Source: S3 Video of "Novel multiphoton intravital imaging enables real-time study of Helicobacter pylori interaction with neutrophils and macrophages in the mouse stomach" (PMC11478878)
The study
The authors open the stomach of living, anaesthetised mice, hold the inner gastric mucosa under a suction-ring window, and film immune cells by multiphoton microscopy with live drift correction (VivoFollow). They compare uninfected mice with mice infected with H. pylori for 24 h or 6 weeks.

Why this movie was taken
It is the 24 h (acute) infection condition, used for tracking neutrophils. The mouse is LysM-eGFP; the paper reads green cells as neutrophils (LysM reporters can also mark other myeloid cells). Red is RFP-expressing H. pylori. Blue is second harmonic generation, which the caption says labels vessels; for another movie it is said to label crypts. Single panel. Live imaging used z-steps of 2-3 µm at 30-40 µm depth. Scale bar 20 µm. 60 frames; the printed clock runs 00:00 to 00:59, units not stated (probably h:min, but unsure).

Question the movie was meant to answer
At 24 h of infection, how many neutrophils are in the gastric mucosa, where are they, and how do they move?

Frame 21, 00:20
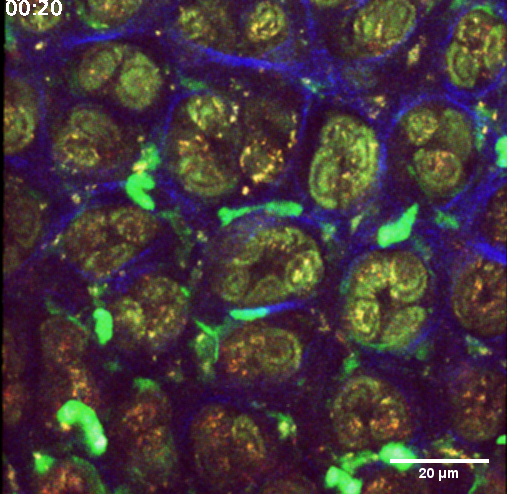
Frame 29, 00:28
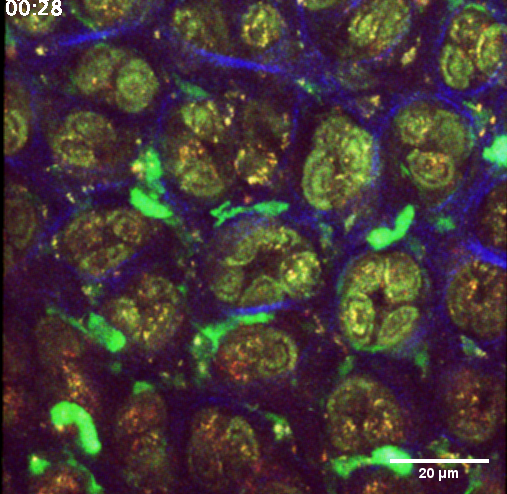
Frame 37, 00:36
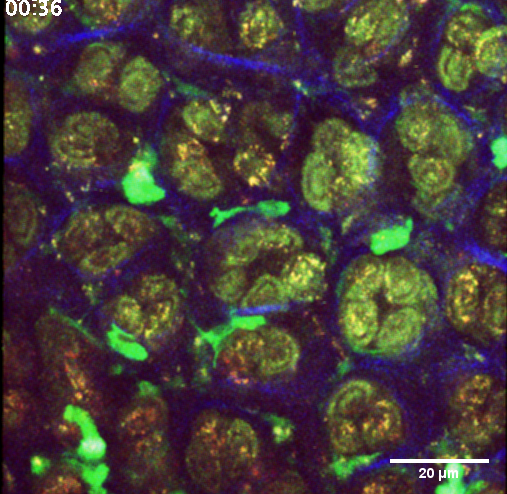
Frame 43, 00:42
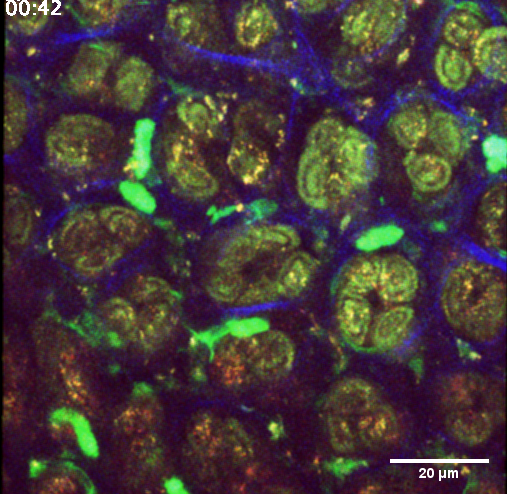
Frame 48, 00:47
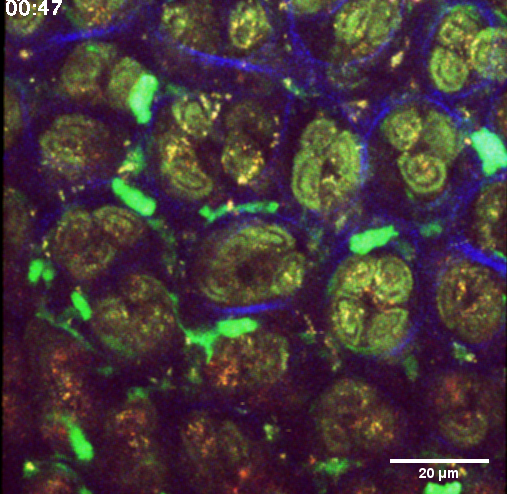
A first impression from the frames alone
Durable neutrophil-branched myeloid cell pairing, with the branched cell changing from a star to a polarised cell with a long gland-hugging process. Seen: the branched cell is star-shaped and alone up to about 00:18. The flat bright cell arrives at 00:19-00:20, their signals join by about 00:28, and they stay joined to 00:59. The branched cell's process toward the neutrophil thickens. From about 00:45 a thin process, roughly 10 µm long, runs the other way along the next gland. Nearby neutrophils shuttle or vanish in that time. Inference: this could be macrophage-neutrophil retention, signalling, or early cloaking or efferocytosis. It could also be a perivascular macrophage touching a neutrophil held in a capillary. Depth shift could reveal a process that was already there, and a green dot near its later tip is visible earlier.

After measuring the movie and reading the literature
Neutrophil parks beside branched cell; focus drifts
In one infected mouse stomach, a bright cell (probably a neutrophil) arrives beside one branched immune cell and stays next to it for most of the movie, while the branched cell's apparent new arm may be partly or wholly a slow change in imaging depth.

This rests on one pair in one movie, without z-stacks or separate cell labels. Two indirect tests of my preferred depth explanation did not support it, so I hold it at about 60%.

After 24 h of H. pylori, the tissue between gastric glands holds branched myeloid cells and many bright neutrophil-like cells. One flat bright cell enters along a second harmonic strand at frames 19-20, clearly apart from a branched cell, and stays beside it to frame 60. Green between them rises to 170 at frame 30, falls to 86-140 in several frames up to 40, and stays high only from about frame 41. "Joined from 00:28" is too strong. Both bodies are at the display ceiling, so touching and overlap look alike.

The branched cell's arm toward the neutrophil was already present at frames 10-18, and a dot near the tip of its later long process by frames 15-18. What is new is the middle stretch, brightening from about frame 46-49. The whole field changes then: remote glands show a different profile (early-late correlation 0.73, late-late 0.93), and the adjoining gland loses half its green. Depth drift exposing a partly hidden process fits. Against it, frame-to-frame changes do not follow remote focus (-0.06), and other green structures do not lengthen late. Real growth remains possible, at about 30%. That the neutrophil triggered it is untested.

A long stay is not peculiar to this pair: bright cells occupy three other sites in 52-60 of 60 frames. In the uninfected movie one Ly6G+ cell stays at a CX3CR1+ cell tip in 66 of 72 frames. Retention by the branched cell or by infection is unsupported, and no engulfment is visible. A neutrophil in a capillary beside a perivascular macrophage fits as well; there is no vessel dye.

The source paper uses the movie for neutrophil number and speed. Figures 2-5 and the S8 movie, which I opened, do not report this contact. The nearest paper opened, PMC5854356, already shows stopped neutrophils in contact with branched microglia, and process extension, in brain; related contacts are published for LPS brain and skin. What is left is a stomach setting, n = 1. Original z-stacks would settle the shape change; Ly6G, a macrophage marker and a vessel dye would settle the contact.

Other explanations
1. Real extension or thickening of the branched cell, whatever the cause: about 30%. For: the middle stretch is new, and the two tests above failed to tie it to focus. Against: arm and near-tip dot pre-date it; timing coincides with the late field change. That the neutrophil causes it: under 10%, from n = 1 with no control.
2. Neutrophil held in a capillary beside a perivascular macrophage, compatible with the best explanation or rival 1: about 35%. For: elongated cell along the SHG strand. Unknown: no vessel dye, and SHG is collagen rather than lumen (established knowledge).
3. Efferocytosis, cloaking or active retention: under 10%. Against: the flat cell remains bright, separate in outline and elongated to frame 60, without a visible engulfment cup; equally long stays at other sites.
4. Both signals one cell: about 5%. Against: the flat cell arrives separately at frames 19-21 with a dark gap.
5. Apparent contact only by overlap in depth: about 15%. For: the flat cell dims at frames 32-33 while the branched cell stays in view.

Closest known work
Nearest: PMC5854356 (passages read). Two-photon imaging in stroke: neutrophil-microglia contacts of several minutes, nearly immobile neutrophils in contact (6 cells), microglia extending processes to passing neutrophils, uptake. Same: a neutrophil stopping at a branched macrophage. Differs: brain, two-colour labels, replicated.
PMC7753044 (passages read): LPS brain; contact, engulfment, nearby processes stretching to the contact.
PMC7660907 (passages read): dermal macrophages interacting with and engulfing LysM-GFP neutrophils.
Uderhardt 2019 (cloaking): seen only as a citation in a search result, not opened.
Left as new: only the stomach setting and one possibly longer stay, with unproven identities and contact. Searches gave no gastric contact paper.

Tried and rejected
Frames 34 and 40 as a natural refocus test: the local index dips (-0.24, -0.17), the remote one does not (-0.07, 0.01): not decisive. First differences against remote focus: null, -0.06. Late lengthening of other green structures as a depth control: no trend; a thin process at far left does become visible by frames 11-18 and persists in the epoch images, but my box for that strand lay mostly below it, so its numbers (13, 190, 40, 27, 111, 76 px) are not used. Bridge level cannot separate touching from overlap, because of the display ceiling. In S2, 65% of red objects lie within 5 px of CX3CR1 signal against 17% of pixels; repeat detections of few cells, colour bleed-through and a dense perivascular network mean no attraction is claimed. First alignment script failed, rewritten in a check.

